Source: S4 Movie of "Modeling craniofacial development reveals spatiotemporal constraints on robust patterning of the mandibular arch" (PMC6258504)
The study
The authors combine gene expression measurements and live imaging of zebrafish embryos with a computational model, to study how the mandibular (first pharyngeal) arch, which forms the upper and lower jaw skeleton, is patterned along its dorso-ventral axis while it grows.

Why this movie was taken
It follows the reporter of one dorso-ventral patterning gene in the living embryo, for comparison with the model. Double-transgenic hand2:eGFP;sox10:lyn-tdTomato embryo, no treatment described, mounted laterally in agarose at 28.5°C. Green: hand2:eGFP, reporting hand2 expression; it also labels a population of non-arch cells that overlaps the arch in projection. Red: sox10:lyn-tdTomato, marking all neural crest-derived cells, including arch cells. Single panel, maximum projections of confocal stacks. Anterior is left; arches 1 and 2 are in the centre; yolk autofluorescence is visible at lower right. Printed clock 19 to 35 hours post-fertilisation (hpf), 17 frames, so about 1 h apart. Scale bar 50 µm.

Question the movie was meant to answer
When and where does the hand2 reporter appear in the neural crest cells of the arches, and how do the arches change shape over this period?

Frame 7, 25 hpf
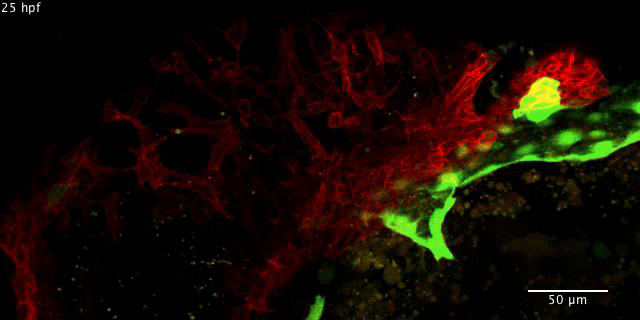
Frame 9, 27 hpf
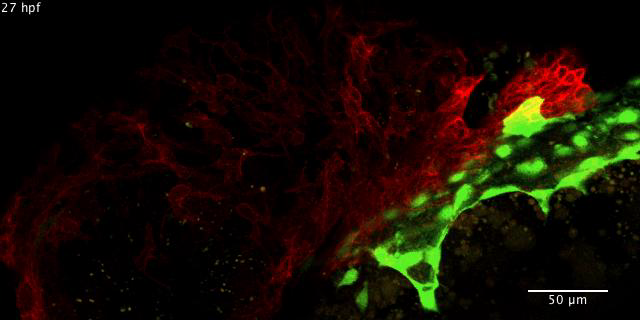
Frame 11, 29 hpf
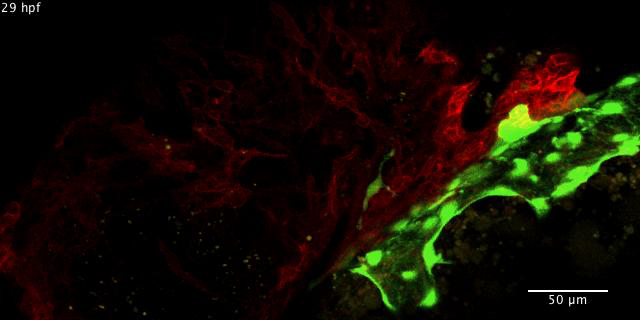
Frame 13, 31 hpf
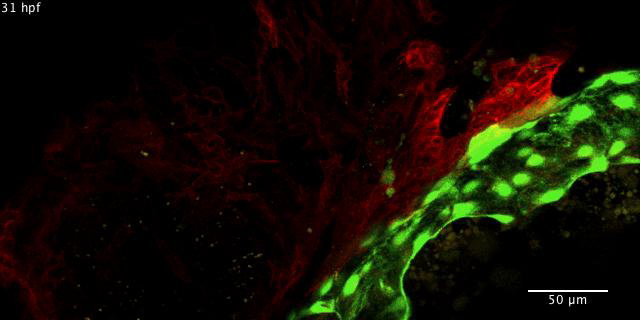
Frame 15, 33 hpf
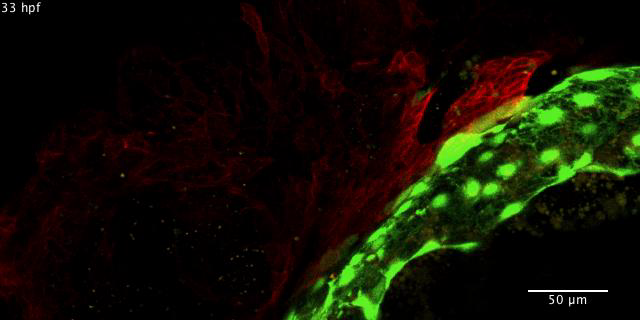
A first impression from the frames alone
An isolated eGFP cell on the yolk may be the source of the dim motile cell that later crosses the arch. Frames: an isolated, fairly bright eGFP cell lies on the yolk ahead of the sheet at 25-26 hpf. At 27 hpf one or two such cells sit close to the anteroventral crest edge. At 28 hpf dimmer cells lie at about that place, and at 29 hpf a dim cell is stretched inside the arch with long processes. Similar dim, beaded cells then lie progressively further dorsally until 34-35 hpf. The positions form a plausible path with falling eGFP. Knowledge: early zebrafish macrophages arise in anterior lateral mesoderm, spread over the yolk and then enter the head. Inference: this could be a macrophage that inherited stable eGFP from a hand2-expressing mesodermal precursor and stopped making it, rather than a cell that engulfed eGFP. Hourly sampling leaves identity unproven, and more than one cell may be involved.

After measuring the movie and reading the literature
Green yolk cells may enter the jaw arch
In one zebrafish embryo, one then two isolated cells carrying a mesoderm-gene reporter lie on the yolk, disappear from it within an hour, and a branched cell of the same colour is seen over the developing jaw arch one to two hours later; hourly images cannot show that it is the same cell or what kind of cell it is.

In one embryo, one event, the movie suggests that a cell carrying hand2:eGFP goes from the yolk to the first arch. It cannot show continuity, cell type or lineage.

The sheet below the arches is probably anterior lateral plate mesoderm, which with this reporter spreads over the yolk and forms mesothelium. Ahead of it lies one isolated eGFP cell at 25 and 26 hpf, 67 and 48 µm away, and two at 27 hpf, the nearer 19 µm away. At 28 hpf none is left on the yolk. A slender cell with a dorsal process stands at the crest edge, touching the sheet in projection. At 29 hpf a branched cell, clear of the sheet, lies over or in the arch. One such object per frame then lies generally further dorsally, 7 of 7 frames, ending over the first cleft at 34-35 hpf. Steps are 7-39 µm per hour after subtracting tissue shift.

Several measurements go against the first reading. eGFP does not fall gradually: total signal at 29 hpf is about that of the yolk cell, then drops three- to fivefold between 31 and 32 hpf, in the hour of the longest step. Depth, division or a different cell could explain this. The 28 hpf cell is redder than its surroundings, weakly against the link. Absence of crest label is supported only where the background is dark, on the yolk and over the cleft; over the crest my test failed its own positive control. Contact at 28 hpf allows the yolk cells to join the sheet while another cell leaves it. An isolated yolk cell at 19 hpf is gone at 20 hpf.

I put the yolk-to-arch link at 0.55 and a single cell over the whole path at 0.2. A macrophage is the leading identity: precursors are known to spread on yolk and enter head mesenchyme after 22 hpf (PMC8651297). Smooth filling of body and processes at 29 hpf favours cytoplasmic eGFP over eaten debris, but a separate granular, red-containing body at 30 hpf shows debris-like material is present. hand2 and pu.1 are listed among overlapping mesoderm fields, while hand2-high cells were distinguished from blood progenitors.

The source paper mentions only overlapping non-arch cells, and Fig 3 skips the informative hours. The dlx5a movie cannot test this. The route is known; a hand2 label on a cell taking it is all that could be new.

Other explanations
Not mutually exclusive; probabilities are judgement.
1. Yolk cells join the sheet, the arch cell leaves the sheet (about 0.3). For: sheet contact at 28 hpf, a bright body at the sheet tip at 29 and a cluster at 30, the 30 hpf process toward the sheet. Against: both yolk cells vanish in the hour when the slender cell appears. One cell joining and one entering is possible.
2. More than one cell makes the 25-35 hpf path (about 0.75-0.8). For: two cells at 27 hpf; 39 µm step with three- to fivefold dimming at 31-32. Depth or division could also dim it.
3. Phagocyte that ate eGFP (about 0.2). For: beads at 31 hpf; a separate granular body at (348,268) at 30 hpf with real red excess, 31 above its ring, as a cell with crest debris could look. Against: smooth filling of body and fine processes at 29 hpf.
4. Angioblast or other mesodermal migrant (about 0.2). For: elongated, branched. Against: solitary, rounds up, no vessel seen.
5. Crest cell with hand2 on (about 0.05). For: red excess 13.7 at 28 hpf; label untestable at 29-33. Against: no crest-level red at 25-27 or 34-35 hpf if it is the same cell.
6. Debris or autofluorescence (under 0.05 at 25-31 hpf; more possible at 32-35). Against: branched shape, eGFP-like hue. For the late frames: small dim bodies already lie near the cleft.

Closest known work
NEAREST: PMC8651297 (opened). Microglial precursors from lateral plate mesoderm spread on yolk, enter cephalic mesenchyme after 22 hpf (citing Herbomel 2001), reach the eye at 26-30 hpf. Same: route and time. Differs: myeloid reporters. Left as new: only that a cell with hand2:eGFP might take that route into arch 1.
PMC6451432 (opened): Il34 guides yolk macrophages into embryonic tissues; il34 in arches at 24 hpf; imaged at 48 hpf and 3 dpf.
PMC8967825 (opened): hand2:EGFP mesoderm spreads over the yolk and forms mesothelium, imaged 18-82 hpf. Passages read describe no solitary cell entering the arch; hand2-high cells are distinguished from blood progenitors.
PMC7916704 (opened): review listing hand2 and pu.1 in overlapping ALPM fields.
PMC5132343 (opened): hand2 lies apart from blood progenitors in posterior mesoderm, another region.
Herbomel 1999 and 2001 seen only as citations.

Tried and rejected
Gradual eGFP loss along the path: rejected. Drift as cause: rejected, tissue moves mostly down or left while the cell mostly moves up. Dim 28 hpf patch at (346,250) as the yolk cell: set aside for the slender cell. Ring test for tdTomato over crest: discarded, fails its positive control; my earlier statement that the 29-31 hpf cell lacks crest label is withdrawn. S5 as replicate: rejected, different reporter. Automatic detection misses 28 hpf because the cell merges with the sheet, so that position comes from crops.

